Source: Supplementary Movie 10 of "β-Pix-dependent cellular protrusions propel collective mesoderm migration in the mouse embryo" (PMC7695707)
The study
The authors use live confocal imaging, cell tracking and 3D reconstruction to test what β-Pix (Arhgef7), a guanine nucleotide exchange factor for Rac1 and Cdc42, does in mesoderm cells of the early mouse embryo, comparing wild-type embryos with embryos lacking β-Pix in the epiblast and its derivatives.

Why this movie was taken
It is the wild-type example, at single-cell resolution, of a nascent mesoderm cell inside a living E7.5 embryo. Membrane-GFP (green) marks the cell membrane; its expression is mosaic (EIIA-Cre), so that a labelled cell can be seen among unlabelled neighbours. The cell was imaged from the lateral side of the embryo (sagittal optical sections), close to the visceral endoderm, which is not labelled in this view. Single panel; each frame is a projection of confocal sections, 8 µm thick in total. One frame every 5 min; the printed clock (h:min) runs from 00:00 to 01:10. Scale bar 10 µm. The directions of the embryo axes in the frame are not stated.

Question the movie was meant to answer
What do the shape and edges of a single wild-type mesoderm cell, including any protrusions, look like in the embryo, and how, if at all, do they change over time?

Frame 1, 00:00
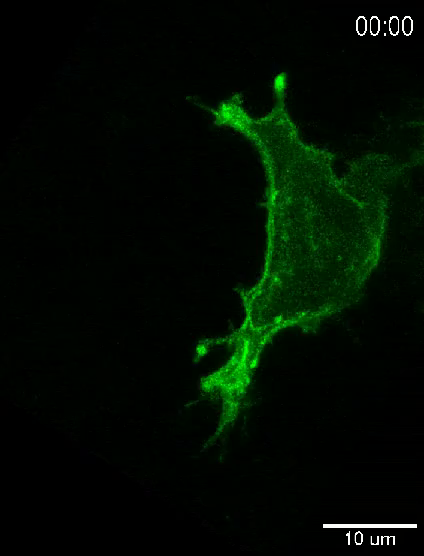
During gastrulation, epiblast cells pass through the primitive streak, undergo epithelial-mesenchymal transition and become mesoderm, which migrates between the epiblast and the visceral endoderm. Migrating cells generally advance by polymerising actin at the membrane: Rac1 favours sheet-like lamellipodia and Cdc42 thin filopodia, while adhesion and actomyosin contraction bring the body along. β-Pix can activate both GTPases, so this wild-type cell sets the reference for how a mesoderm cell builds and remodels protrusions in the embryo.

Membrane-GFP marks only some cells, so the dark surroundings probably hold unlabelled neighbours and matrix, and contacts with them cannot be seen. One labelled contact is possible: a dim membrane band runs from the cell's convex flank, near one shoulder, to the edge of the field, and may be a rear process or another labelled cell. The cell is already mesenchymal and extended, with a broad body about 20 µm long that sends processes from both ends. One end narrows into a stout process about 14 µm long, which widens, then splits into fine filopodia-like tips; a thin side branch ends in a swelling. The opposite end carries two shorter processes, one knob-tipped and one with a fine filament. The smooth, concave edge between the ends bears only tiny spikes, which may mean it is under tension or pressed against a neighbour. Bright processes probably reflect folded or stacked membrane in the projection. One frame cannot show which end leads, or whether any process is growing or retracting.

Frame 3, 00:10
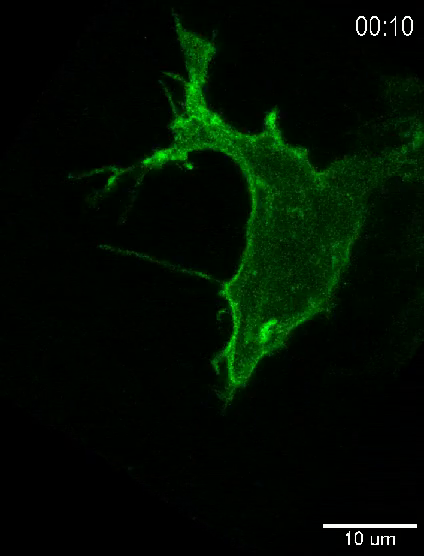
The cell is exploring with one end while it draws in the other. Within five minutes, the short process beside the knob-tipped one extended about 12 µm as a curved arm with a spread, filopodia-fringed tip. By 00:10 that tip had thinned to a beaded remnant with fine filaments, while a second branch about 10 µm long, broadening toward its tip, rose from the arm, leaving this end two-armed. This suggests that local actin assembly, probably driven by Rac1 and Cdc42, is being redirected as the first branch loses support.

At the other, tapered end, the stout process retracted by about 5 µm and its neck widened into a blunt taper, probably by contraction and cytoplasmic inflow. A straight filopodium about 14 µm long now leaves the concave edge where a tuft of short spikes stood, so that edge is not uniformly quiet. The body shifted only about 2 µm toward that side, which tissue drift could explain. On the opposite, convex flank the dim band still joins the rear shoulder as a broad wedge. It may be a trailing process of this cell, an overlapping labelled neighbour, or a contact between the two.

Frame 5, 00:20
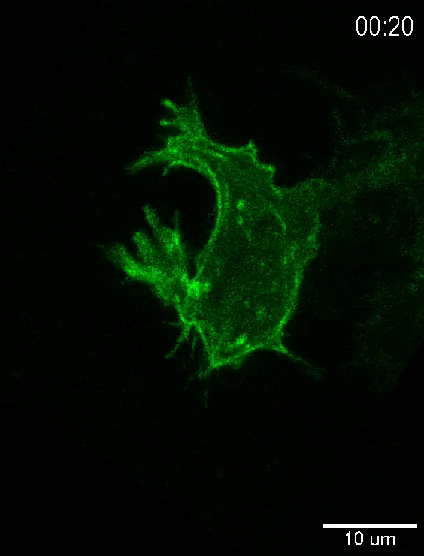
The cell is moving its main protrusive activity from its two-armed end to the concave side between its two ends. The lone filopodium on that side was replaced by 00:15 with a shorter, thicker, branched process, and by 00:20 with a fan about 10 µm long, whose broad fingers share a webbed base. This suggests branched actin, probably Rac1-driven, filling in around a filopodial scaffold, although five-minute sampling cannot prove that the fan grew from that same filopodium.

Meanwhile the two-armed end lost ground: its upper branch first collapsed to a thread, then shortened to a small crown of fingers, and the other arm withdrew about 6 µm. The tapered end broadened and gained a filopodium at a new corner.

The body's front and back edges both shifted roughly 4 µm toward the fan side, which supports translocation that way, though tissue drift remains possible. The rear shoulder draws away from the labelled membrane behind it, and the band between them grows dimmer.

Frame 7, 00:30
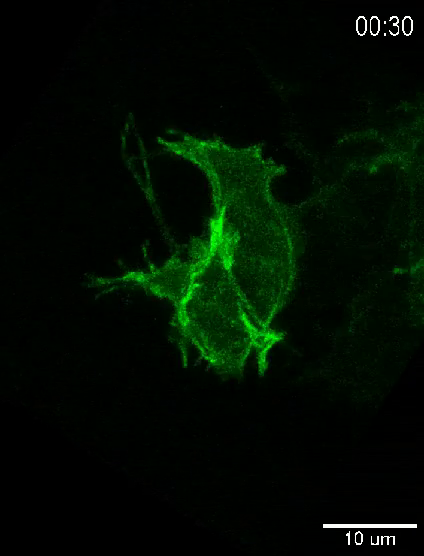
The cell swaps its broad fan for longer, thinner probes that soon pull back. By 00:25 the fan had become a tapering, branched arm reaching about 9 µm farther, beside two filopodia sharing a stalk and extending about 20 µm. By 00:30 the arm had withdrawn by about 7 µm and the filopodia were fainter and shorter, their tips now close together. This suggests brief bursts of bundled actin growth, perhaps Cdc42-driven, without lasting anchorage, although tips may also leave the imaged slab.

The two-armed end lost its crown and became a short taper. The rear shoulder pulled in by about 3 µm, and the dim band behind it thinned to a faint strand, so that strand may be a retraction fibre left at an old contact. The concave edge barely moved. This interval therefore shows rear retraction more than advance.

By 00:30 bright membrane seams cross the body in an inverted V, as the body's visible area falls by about 15%. The cell is therefore probably folding over itself, but a second labelled cell or a new boundary from division could also give such seams; no rounding was seen, so division is unproven.

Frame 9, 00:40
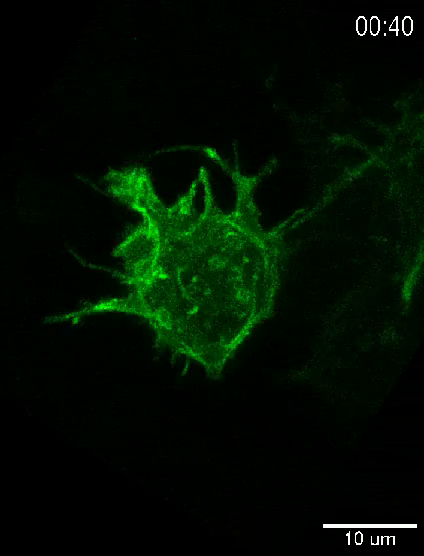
The cell gathers its elongated body into a compact one while sending thin protrusions out in several directions. Body length falls from about 24 to 18 µm as the once two-armed end collapses to a narrow, branched stalk, probably because cortical contraction drives cytoplasm inward while attached membrane lags as fibres.

The fan side remains active. By 00:35 the twin filopodia had gone and a new broad arm about 11 µm long had formed; by 00:40 it had shortened to a ruffled fan, while the neighbouring frayed arm had given way to a tapered process about 11 µm long. Tip turnover thus continues during rounding.

The rear strand is now sharper and spans about 14 µm toward dim labelled membrane. It lies where the broad band once joined the rear shoulder, so it could be a retraction fibre, a cell-cell contact or a neighbour's protrusion.

The seams have spread toward the body outline, which weakens the division-boundary reading; a second, overlapping cell remains possible. Rounding could precede mitosis, but no division is visible. Internal bright spots may be endocytic vesicles or surface folds.

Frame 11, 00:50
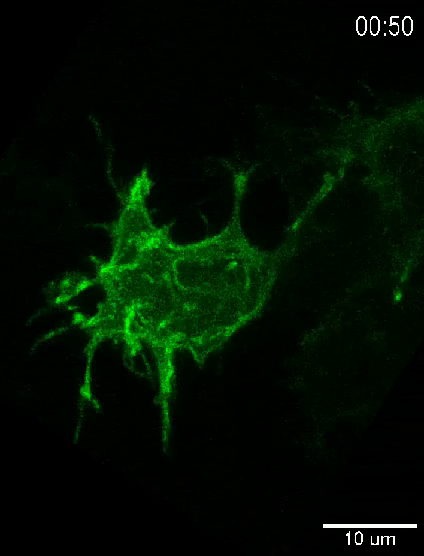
The cell abandons its compact shape and re-extends toward the fan side, so its long axis now lies roughly at right angles to the original one. This argues against the rounding being preparation for mitosis. The fan-side margin advances about 3 µm while the rear moves only about 1 µm, so the body stretches along this axis rather than shifting as a whole.

By 00:45 the fan-side processes had become a bright sheaf of fingers about 7 µm long, with a second splayed arm beside it. By 00:50 the sheaf had broken into beaded remnants and the splayed arm had given way to a thin process about 10 µm long. A straight process about 11 µm long had also emerged from the formerly tapered end, where only a short corner stood five minutes earlier. Actin assembly therefore probably keeps shifting between nearby sites.

The ruffled fan narrows to a cone, and the edge between it and the thinning stalk withdraws about 3 µm into a smooth arc, consistent with cortical tension between two anchored points. The strand toward the neighbouring labelled membrane persists, favouring a lasting attachment, although its link to the cell is now faint.

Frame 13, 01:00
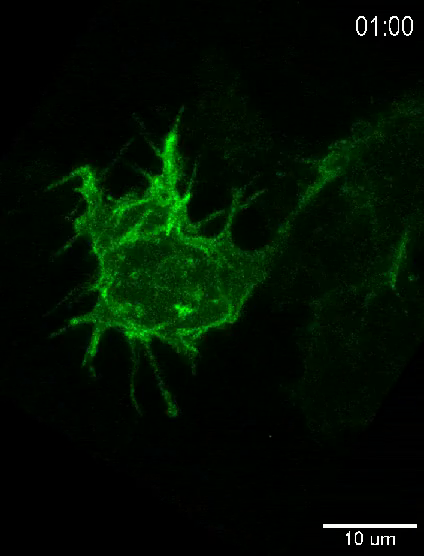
The cell first contracts, then redirects its strongest protrusive activity to the margin between the fan side and the thin stalk. At 00:55 the body shows its smallest visible area and brightest internal seams so far, as the fan-side margin draws back by roughly 3 µm. This fits contraction that folds surplus membrane.

The cone became a bright sheaf of ribs by 00:55. By 01:00 it had given way to two arms joined by ridged membrane, the taller reaching about 6 µm beyond the old cone tip. This fits actin bundles stiffening a folding lamella that then splits, probably with both Rac1 and Cdc42 contributing.

At the formerly tapered end, the straight process lengthened to about 14 µm and forked, then shortened to a knob-tipped filament of about 8 µm beside a second thin one. The fan side now bears only short spikes and fine filopodia.

By 01:00 the body is a smoother oval and its seams have faded, so the earlier stretch toward the fan side was not sustained. That fading favours transient surface folds over a division boundary. The strand now looks continuous with the neighbouring labelled membrane, strengthening the case for lasting attachment, although overlap in projection remains possible.

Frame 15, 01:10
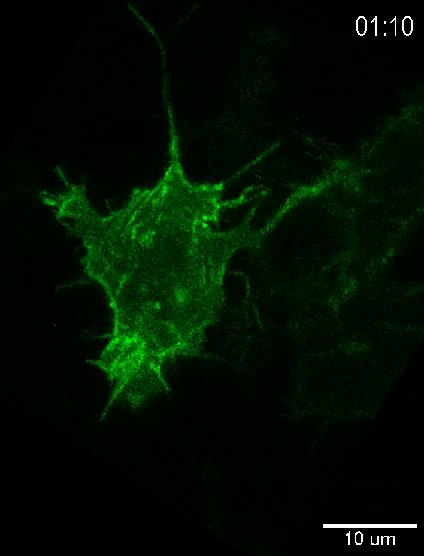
The cell abandons its oval shape and stretches along the axis between the formerly tapered end and the opposite margin, extending protrusions at both ends. By 01:05 the membrane below the taller arm had spread into a webbed lamella, and the body's visible area grew by about 20%. By 01:10 the arm had narrowed into a kinked filopodium at least 18 µm long, about twice its length five minutes earlier; it runs to the limit of the field, so its tip may lie beyond. This fits fast bundled actin growth, perhaps Cdc42-driven, although a pre-existing tip could have entered the imaged slab.

At the formerly tapered end, one filopodium remained at 01:05, then a folded, ruffled lobe replaced it and reached about 7 µm past the old body edge. It suggests branched actin, probably Rac1-driven, filling in around a filopodial scaffold. The waist narrows by about 4 µm as the rear flank draws in, consistent with cytoplasm moving toward both ends. A thin curved filament left outside that flank may be a retraction fibre.

The second, shorter arm of the previous interval still stands at the corner of the fan side, with a splayed tip, so not every protrusion turns over within five minutes. The rest of the fan side carries only a filopodium about 9 µm long at 01:05 and small spikes at 01:10. The strand to the neighbouring labelled membrane persists and still meets a short arm of the cell, further favouring lasting attachment. No division has appeared.

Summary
After leaving the primitive streak, mesoderm cells migrate between epiblast and visceral endoderm. Such cells generally advance by actin-driven protrusion, adhesion and contraction. This wild-type cell rebuilt its outline almost every five minutes. At 00:00 it was elongated, with processes at both ends. By 00:20 its end processes had shortened and a fan of webbed fingers had grown from the side between them. Longer, thin filopodia replaced the fan by 00:25, then withdrew. The body compacted to about 18 µm by 00:40 while protrusions continued, re-extended at right angles to its first axis by 00:50, contracted again at 00:55, and by 01:10 was stretched between a filopodium at least 18 µm long and a ruffled lobe.

Although no single protrusion persisted as a leading edge, the body shifted roughly 16 µm toward the fan side. About 14 µm of this came in the first 45 minutes, near 0.3 µm/min; the body then mostly changed shape in place. From 00:30 the cell moved about 8 µm, while neighbouring labelled membrane moved only about 3 µm the same way, so drift alone is unlikely to explain the shift; earlier drift is unknown. In other mouse embryos, mesoderm cells likewise alternate straighter displacement with tumbling, and extend and retract long protrusions several times before the body moves (PMC6450669). A labelled link behind the cell was present throughout, as a broad band at 00:00 that thinned to a strand by 00:30. Roles for Rac1, Cdc42 and contraction are inferred, as only membrane is labelled.

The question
The cell is irregular and branched, and bears thin filopodia, broad webbed or ruffled protrusions, and smooth concave edges between them. Protrusions point in several directions at once, and most change form or vanish within five to ten minutes. Exceptions are the rear strand, the thin stalk seen from 00:40 to about 01:00, and a splayed arm seen from 01:00 to 01:10. The frames at 00:00, 00:20, 00:40, 00:50 and 01:10 show the change from elongated to compact and back.

The movie answers the descriptive question clearly for this one cell. It answers only partly how individual protrusions grow or end, because five-minute sampling, the 8 µm slab and the limits of the field can miss steps. It cannot relate protrusions to embryo axes, establish how typical the cell is, or test β-Pix function.

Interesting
1. The body shifts toward the fan side, then stalls, although protrusions turn over in many directions throughout. Protrusive activity alone therefore does not set movement; biased rear retraction, or which protrusions attach, may do so. Confidence is moderate, since drift before 00:30 could not be measured. Tracking against unlabelled neighbours with a nuclear marker, plus an actin or adhesion reporter, would test this.

2. The rear link to labelled neighbouring membrane outlasts most other protrusions and thins as the rear shoulder withdraws. It could be a retraction fibre left at an old contact, a cell-cell contact that guides or tethers the cell, or a neighbour's process. Confidence in its persistence is high, in true contact moderate to low. Two-colour mosaic labelling with a cadherin reporter, then laser cutting, would distinguish these.

3. Internal seams brighten as the body's visible area falls, at 00:30 and again at 00:55, and the cell later spreads without dividing. These may be contractile pulses that fold surplus membrane or drive endocytosis, though part of the cell leaving the slab could also reduce the area. Confidence is low. Myosin and endocytic reporters, faster 3D imaging and contractility inhibition would test it.

